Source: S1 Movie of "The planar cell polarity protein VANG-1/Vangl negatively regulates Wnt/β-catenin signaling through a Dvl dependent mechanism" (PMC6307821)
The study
The authors use C. elegans larvae to test whether a planar cell polarity protein, VANG-1/Vangl, affects how the Q neuroblasts and their descendants respond to Wnt signals. They compare cell positions and gene expression in wild type and mutants.

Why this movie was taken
It is the wild-type reference for a matching movie of a double mutant. A synchronized young larva (4–5 h after hatching) carries transgene heIs63, which puts GFP at the plasma membrane and in the nuclei of the QR neuroblast lineage and of the seam (V) cells; both are shown in green, so the two locations share one colour. Labels on the first frame mark QR and seam cells V1 to V5. Anterior is left. Single panel, confocal (63x objective, z-stacks of 0.5 µm steps), one time point every 15 min. The stated total is 7 h, but the file has 22 frames, which at 15 min would span about 5.25 h. No clock or scale bar is given.

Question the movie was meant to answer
In a wild-type larva, what do QR and any descendants do over time, and where are they relative to the seam cells?

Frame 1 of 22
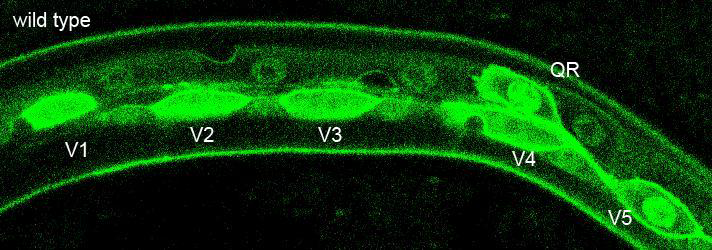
The larva's right flank carries a row of epidermal stem cells, the seam cells V1–V5, and one migratory neuroblast, QR, which is known to arise between V4 and V5. In wild type, QR normally polarizes and moves anteriorly over V4, then divides; its descendants continue forward and produce three neurons (AQR, AVM and SDQR) plus cells that die. Its left counterpart, QL, responds to the Wnt EGL-20 through β-catenin, switches on the Hox gene mab-5, and sends its descendants backward. QR sees the same ligand but normally stays below that response threshold. This movie sets the wild-type baseline for asking whether VANG-1 affects that sensitivity; the reporter shows cell shape and nuclei, not Wnt signalling itself.

QR is already polarized and moving into position, or has just done so: its body and rounded nucleus lie over V4, with a broad, irregular anterior edge that is probably protrusive. A thin membrane strand runs back to V5, either QR's trailing process or seam-cell membrane, since both lineages carry the same label. QR appears undivided. V1–V5 are also single cells, mostly spindle-shaped and widely spaced, with thin processes between some neighbours, so their first larval divisions have not yet occurred. The fainter round nuclei nearby are probably hypodermal.

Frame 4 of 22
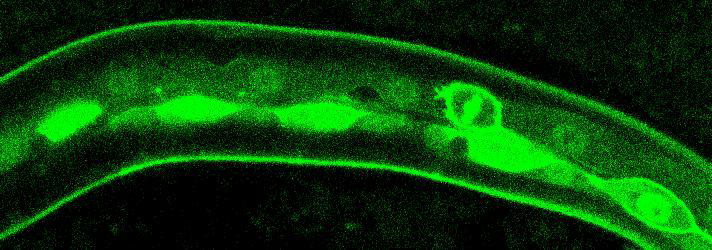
QR has finished its first stretch of migration and entered mitosis. Over the first three time points it stays elongated with a round interphase nucleus, and its ragged front and nucleus edge forward along V4. By the current frame the cell has rounded up over the anterior end of V4 and its nuclear signal, known to be a histone fusion in this transgene, has condensed into a narrow bar with clear cytoplasm on both sides. This is a metaphase plate, formed within one 15-min interval. It lies across the body axis, slightly tilted, so the spindle should separate QR.a and QR.p roughly anterior to posterior.

QR's tapered rear has been withdrawn, suggesting that part of the earlier strand toward V5 was its trailing process; the V4–V5 link that remains is probably seam-cell membrane. Fine anterior spikes persist, either remaining protrusions or retraction fibres, so rounding has not erased all front–rear asymmetry. V1–V5 remain undivided.

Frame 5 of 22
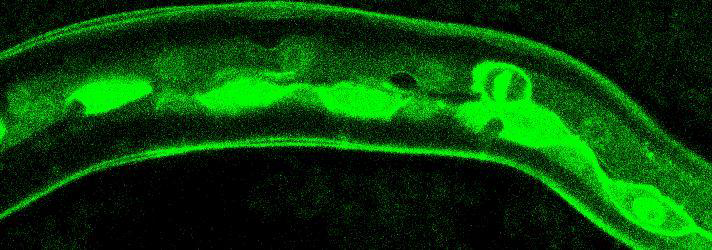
QR is still in mitosis and has not separated its chromosomes. The histone label remains a single narrow bar with clear cytoplasm on either side, now more nearly perpendicular to the body axis. That fits a metaphase plate that has persisted or re-aligned, since anaphase would give two separate masses. Either the spindle checkpoint has not yet been satisfied, or anaphase is imminent; 15-min sampling cannot separate these. The plate's tilt may come from spindle rotation or from the larva's changed posture.

QR stays rounded over anterior V4, so migration has paused. The fine anterior spikes have given way to a thick, membrane-rich cap, with a smaller clear zone between it and the plate than behind. The cap could be gathered protrusive membrane or overlap with V4, so it is not evidence for a daughter cell yet.

V4 keeps the anterior lobe and round unlabelled notch that it has had since the first frame, perhaps where an unlabelled neighbour presses into it. The lobe and the link to V5 look heavier only because the whole seam row is brighter at this focus. V1–V5 remain undivided.

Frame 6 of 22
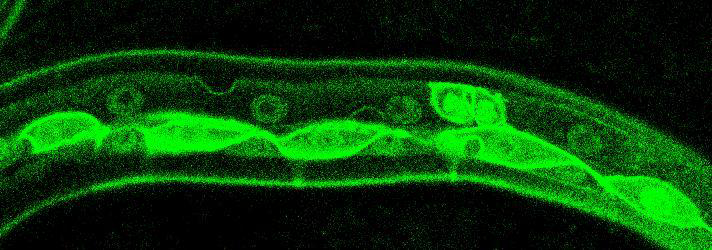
QR has completed its division, leaving two daughters in line along the body axis over anterior V4: QR.a in front and QR.p behind. The single metaphase bar has been replaced by two rounded histone-labelled nuclei with labelled membrane between them. Anaphase, furrow ingression and nuclear re-formation were therefore all largely completed within one interval, so the earlier bar was not a lasting checkpoint arrest. Final abscission cannot be judged here.

QR.a looks somewhat larger and has a broad, squared front where the thick membrane cap lay. The cap was therefore probably at least partly QR's own cortex, and QR.a may be regaining anterior polarity, but neither daughter has clearly moved away yet. This anterior placement fits the expected wild-type QR pattern.

V1–V5 remain undivided. V3 and V4 each now show a thin process running from their anterior part to the ventral midline. In other work with this same reporter, undivided seam cells reach down in this way between the ventral P cells, and the projection widens as the seam cell divides (PMC7181193). Its thinness here therefore supports the pre-division state. Focus has changed, so the processes were probably there before.

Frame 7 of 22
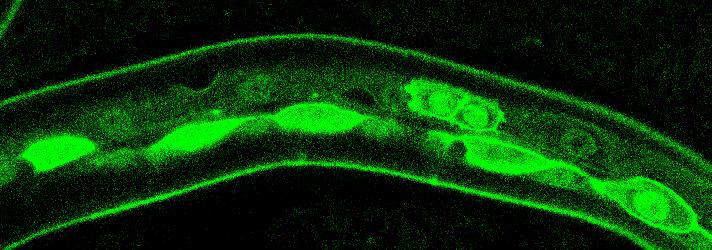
QR.a and QR.p are spreading again after division, but have made little clear net progress forward. The pair now covers a longer stretch of the flank, with an irregular margin and short spikes at QR.a's front and around QR.p's rear. This fits cells rebuilding their actin cortex and protrusions as they leave mitotic rounding. The larva has shifted by about as much as the two nuclei have; relative to V4 and V5 the nuclei hardly moved, while the pair's membrane outline extends both ways. QR.a's front now reaches slightly past V4's anterior tip, which is probably protrusion ahead of cell-body movement.

Both nuclei are round, and QR.p's is clearly outlined, consistent with interphase. The daughters remain side by side, so their separation and later fates are not yet visible.

V1–V5 are still undivided, and V5 shows a round interphase nucleus. The thinner, fainter seam links and the gap beneath the Q daughters could reflect posture or focus, so they do not establish lost contact.

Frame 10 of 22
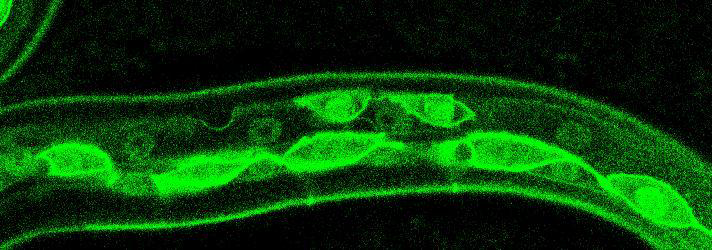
QR's daughters have now begun their own anterior migration and have separated, with QR.a clearly the faster. QR.a first stretches forward while still abutting QR.p, becoming a tapered cell whose tip reaches over the rear of V3. By the current frame its nucleus lies over V3 as well, so protrusion is followed by movement of the cell body. Most of this advance takes place in the last two intervals, after a slow start.

QR.p has moved less, to just in front of V4, and extends a tapered process toward QR.a. Known work links such leading edges to Arp2/3-driven actin; why QR.p lags is unclear, though it may simply have polarized later. The clear gap between their bodies indicates that they now move separately, although a fine connection could be missed.

Forward movement past V4 fits QR descendants that have not switched on mab-5, which is not reported here. Both daughters and V1–V5 remain undivided; the V3–V4 link varies with focus.

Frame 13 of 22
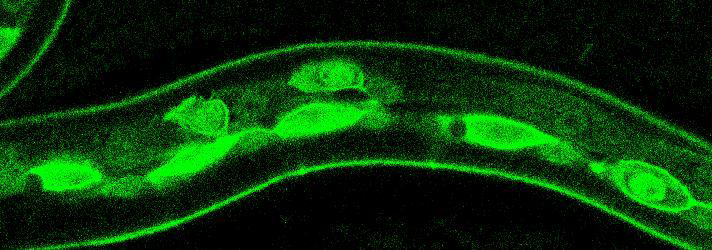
Both QR daughters are now in sustained anterior migration, and QR.p has overcome its earlier lag. QR.a moves first, leaving V3 and reaching the rear half of V2, with its largest steps early and a smaller one at the end. QR.p barely advances at first, then crosses from the front of V4 to lie over V3, narrowing the gap in the last interval. This supports a delayed start rather than an inability to migrate.

QR.a changes from a tapered cell to one with a broad, jagged front, briefly drawing out a rear process before its rear becomes smooth and rounded. That fits cycles of actin-driven protrusion and rear retraction. Its slowing could be a pause between cycles or preparation for division, but neither daughter shows condensed chromosomes.

The seam cells remain undivided and keep their order, so the neuroblasts are moving past them. The faint seam links here probably reflect focus. Both daughters following the forward route fits the expected low canonical Wnt response, though this reporter cannot test it.

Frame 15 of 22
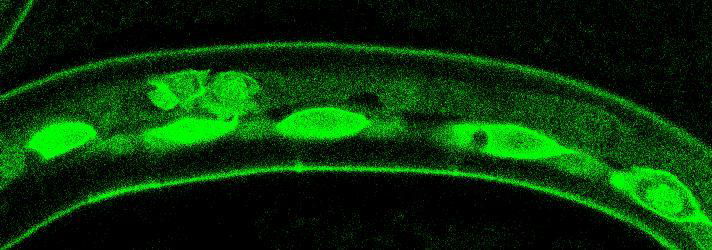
QR.a has divided unequally, producing a small anterior cell, QR.aa, and a larger posterior sister, QR.ap, while QR.p keeps migrating. Both daughters first appear as separate, rounded cells touching over V2, each outlined by membrane, with QR.ap showing about twice the area of QR.aa. Mitosis and furrowing took less than one interval, so QR.a's earlier slowing probably reflected preparation for division. In other work, myosin II enriched on the anterior side of Q.a is thought to shrink that half (PMC8885824), although temperature-sensitive myosin mutants showed no significant change in Q.a's size asymmetry (PMC11125515). QR.aa is known to die and QR.ap to become the neuron AQR. Death is not yet evident: QR.aa remains compact and bright.

By the current frame, QR.ap has respread into an angular, ragged cell, consistent with renewed cortical actin protrusion, but has advanced little relative to V2. QR.p first reaches V3's front with a faint leading extension, then takes a larger step to the rear of V2 and closes up behind QR.ap. It shows no clear division. V1–V5 remain undivided, so the Q lineage is dividing ahead of its seam neighbours.

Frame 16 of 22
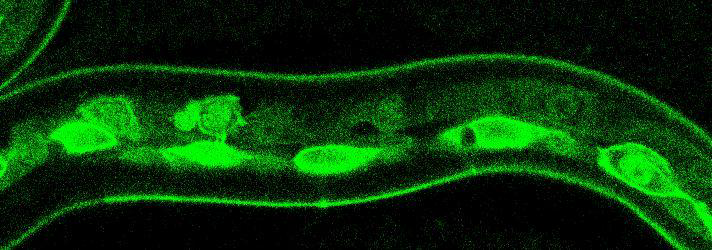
QR.ap has resumed anterior migration and left its small sister behind. It has travelled about three quarters of a seam-cell spacing, from over V2 to the rear part of V1, its longest step since birth. This is too far for the larva's change in posture to explain, because the compact, bright cell that best matches QR.aa has barely moved relative to V2. QR.ap must therefore have passed QR.aa, which was born in front of it. Respreading after mitosis thus came before fast migration, and QR.ap's ragged membrane fits continued actin-driven protrusion.

QR.p has moved up by about a quarter of a seam-cell spacing, from V2's rear to over its middle, and now sits against QR.aa's rear. The small-plus-large pair could suggest that QR.p has divided, but in other work the small, dying QR.pp forms at the posterior, whereas this small cell is anterior. QR.aa's immobility fits its known apoptotic fate, but it shows no fragmentation or clear engulfment yet. V1–V5 remain undivided.

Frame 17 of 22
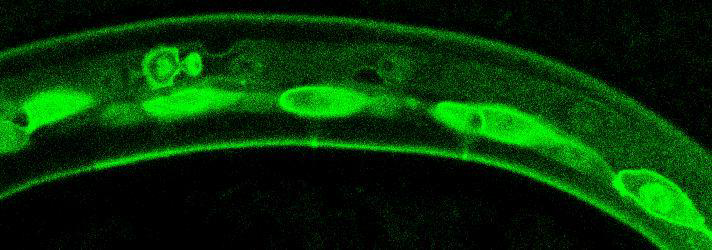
QR.p has most likely just divided, leaving a large anterior daughter, QR.pa, over V2's front and a small posterior one, QR.pp, over V2's middle. No mitotic figure was caught, but the pair looks newly born: the large cell has a smooth membrane ring around a small, bright nucleus in clear cytoplasm, and a narrow neck joins it to the small cell. QR.ap and QR.aa looked much the same when first seen, in mirror order. In other work QR.p divides with the large daughter in front, about 3.5 times the size of QR.pp (PMC10259474); here the area ratio is about 3.5. That asymmetry comes from a spindle displaced to the rear and Arp2/3-driven expansion of the anterior cortex (PMC8885824), which this reporter does not show.

Position supports the same reading. The small cell lies almost exactly where QR.p was, about a quarter of a seam-cell spacing behind the place QR.aa had held since birth. The rival view, that QR.p simply overtook QR.aa, would need QR.aa to have moved backward. QR.aa is then no longer visible; it may have been engulfed or lie out of focus.

QR.ap is no longer identifiable over V1, so it has probably moved beyond the field, though focus could hide it. V3 and V4 keep their thin ventral processes and remain undivided.

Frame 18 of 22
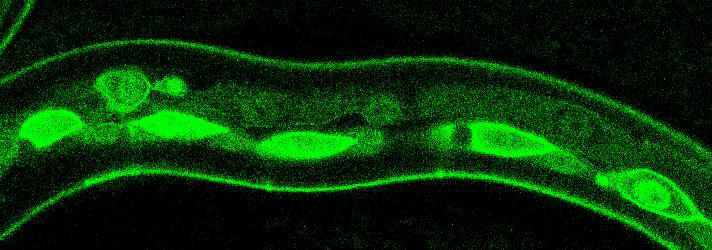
QR.pa, the probable large daughter of QR.p, is still moving anteriorly and has pulled further away from its small sister. It now lies ahead of V2, over the gap toward V1, while the presumed QR.pp has kept its place over V2. The strand between them has lengthened, and the small cell is drawn out toward it. The larva's new bend cannot explain this, because the cells separated relative to V2 as well as to each other. The strand is probably a remnant bridge from the recent division, stretched as QR.pa leaves.

QR.pa's outline has grown by nearly half, and its compact nucleus and clear cytoplasm have given way to a diffuse, granular signal. This fits a cell spreading and rebuilding an interphase nucleus after mitosis, though a shift in focal plane could also blur the nucleus. QR.ap likewise became larger and more granular one frame after its birth. Migration thus resumes almost at once, as in other work where QR.pa makes a further short move forward (PMC10259474).

V5 still has a single interphase nucleus, and V4's notch is unchanged, so neither shows division.

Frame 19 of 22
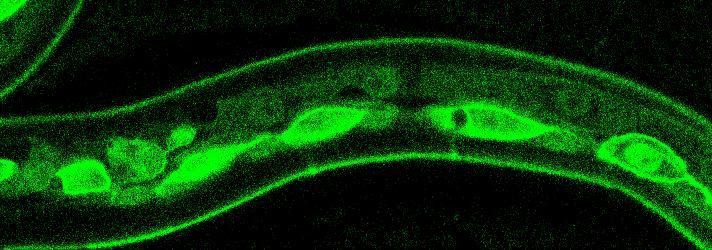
QR.pa, the probable large daughter of QR.p, has slowed. It gains only slightly toward V1, and the larva's new bend accounts for most of its apparent closeness to V1, since the small sister shifts the same way. The presumed QR.pp stays over V2's front and remains compact, with a narrow contact toward QR.pa's rear, so it has neither followed nor visibly broken up.

QR.pa has lost its smooth, round outline and now has an uneven front with a lobe, probably renewed protrusion. Its granular signal shows neither a plate nor two nuclei, so there is no sign of the next division yet.

More tissue ahead of V1 is now in the field, yet no sharp QR.ap appears there, which fits it having moved farther forward; the diffuse signal there could be hypodermis or QR.ap out of focus. V4's round unlabelled hole has been in its anterior lobe since the start, so it is a standing feature, perhaps an unlabelled neighbour or vacuole, and not a division furrow.

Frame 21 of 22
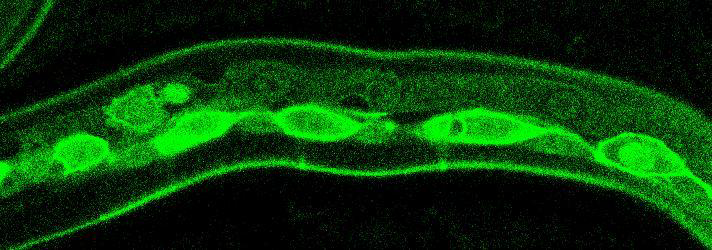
QR.pa, the probable large daughter of QR.p, has stopped making net headway. After about half an hour it still sits midway between V1 and V2. It briefly seems to near V1, but its small sister shifts the same way relative to V2 and both return, so bending of the larva explains that excursion. QR.pa becomes lobed, then compact with short spikes around its edge, which suggests its cortex stays active without productive polarity.

In other work, QR.pa makes a short move after its birth, switches on the Wnt receptor MIG-1/Frizzled, and stops through β-catenin-dependent Wnt signalling before dividing to give AVM and SDQR (PMC10259474). The halt here fits that, but the reporter shows neither the receptor nor the Wnt response, and a pause is also possible. The lobed shape is not a division, because a single cell is seen again one frame later, with neither a metaphase plate nor paired nuclei.

The presumed QR.pp is compact and intact, lying close behind QR.pa without a clear strand, so its death is not yet visible. V1–V5 show no clear division: V3 and V4 still send thin processes to the ventral midline. The fine extension and bright spot behind V3 may be seam contact, but could reflect focus.

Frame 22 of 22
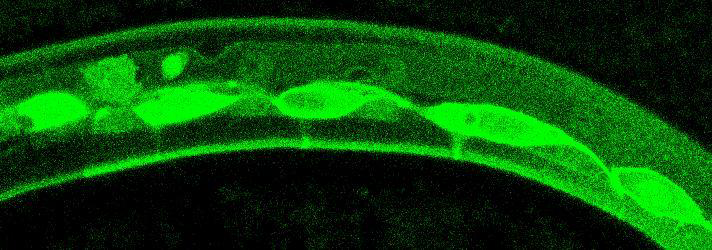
QR.pa, the probable large daughter of QR.p, has separated clearly from its small sister but remains between V1 and V2, so the halt largely holds. The gap between the two widens by about half, more than the roughly one-sixth increase in V1–V2 spacing as the larva changes posture. Only a small part of this looks like forward movement relative to the seam cells; the small cell also sits slightly further back over V2. QR.pa is now broad and angular, consistent with respreading after its compact phase, but shows neither a metaphase plate nor two nuclei.

The presumed QR.pp is oval and isolated, with no visible strand, and still intact about 75 min after it first appeared. That is not surprising, since in other work Q.pp was engulfed and digested within 150 min (PMC8885824), so the movie ends before its death can be judged.

V1–V5 end undivided and in order, and V2, V3 and V4 each show a narrow process to the ventral midline, as expected before seam division. The wild-type QR lineage has therefore moved from V4 to beyond V2 against this seam row without turning back, as expected if mab-5 stays off. The final division producing AVM and SDQR is not seen.

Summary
Seam cells form a stationary epidermal row along which the QR neuroblast lineage migrates. Times assume 15 min per frame; a 7 h total would stretch them. QR begins polarized over V4, rounds up with a metaphase plate at 45–60 min, and by 75 min has formed QR.a and QR.p, one ahead of the other. The daughters respread before moving. QR.a leads, reaching V3 by 135 min and V2 by 180 min, and by 195 min it has divided into small anterior QR.aa and larger QR.ap. QR.ap respreads, passes its sister to reach V1 by 225 min, then cannot be identified. QR.p starts late but reaches V2 by 210 min and by 240 min has very probably divided there with the opposite polarity, into large anterior QR.pa and small posterior QR.pp. QR.pa moves on and halts between V1 and V2 from about 270 to 315 min. The cells thus alternate migration, mitotic rounding and renewed protrusion, probably rebuilding cortical actin each time. V1–V5 show no clear division, and V3 and V4 keep the thin ventral processes typical of undivided seam cells (PMC7181193).

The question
The movie answers the positional question clearly and most of the lineage question. QR divides over anterior V4 (frames 4–6), and both daughters migrate anteriorly past V3 (frames 7–15). QR.a divides unequally over V2 (frame 14), and its larger daughter reaches V1 (frame 16). QR.p divides unequally over V2 (frame 17): the newborn-looking pair, its area ratio of about 3.5 and its large-anterior order all match the known QR.p division (PMC10259474), though mitosis itself was not caught. QR.pa then moves from V2 to between V1 and V2 (frames 17–22). No large migrating descendant turns back. In the matching double mutant, by contrast, QR.p stays behind and divides over the rear of V4 with the same large-anterior order, so its position changes while division polarity does not. The movie does not establish the death of QR.aa or QR.pp, AQR's final position or the birth of AVM and SDQR. The forward route fits low mab-5 activity, but Wnt response and VANG-1 function are not measured, and this is one animal.

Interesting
1. Both small cells stay near V2 while their large sisters leave, but they seem to last for different times. QR.aa is seen for three frames (14–16) and then lost; the presumed QR.pp is intact for all six frames after its appearance (17–22). QR.aa may be cleared faster, or may be hidden beneath QR.pa. Confidence: high that the small cells do not migrate, moderate for QR.pp's identity, low for QR.aa's clearance. Imaging every 1–2 min with a caspase or engulfment reporter, and repeating in ced-3 mutants, would test this.

2. QR.a migrates well before QR.p, although QR.p later moves readily (frames 7–15). By frame 10 QR.a has gained about 0.8 of a seam-cell spacing and QR.p about 0.2. The sisters may inherit different polarity machinery or receptors, or QR.a may obstruct QR.p. Confidence: high for the delay, low for its cause. Labelled actin and endogenously tagged receptors, plus laser ablation of QR.a, could separate these.

3. V1–V5 remain undivided throughout, and QR.pa does not divide. In other work seam daughters are present, and QR.pa normally divides, by 8–9 h after hatching (PMC10259474); this movie ends at about 9–10 h. Imaging may have slowed the whole larva, as in another Q time-lapse where migration and division ran about twofold late (PMC4749177). Confidence: high that no division is visible, moderate for delay. Compare unmounted siblings and a seam CDK-activity sensor.

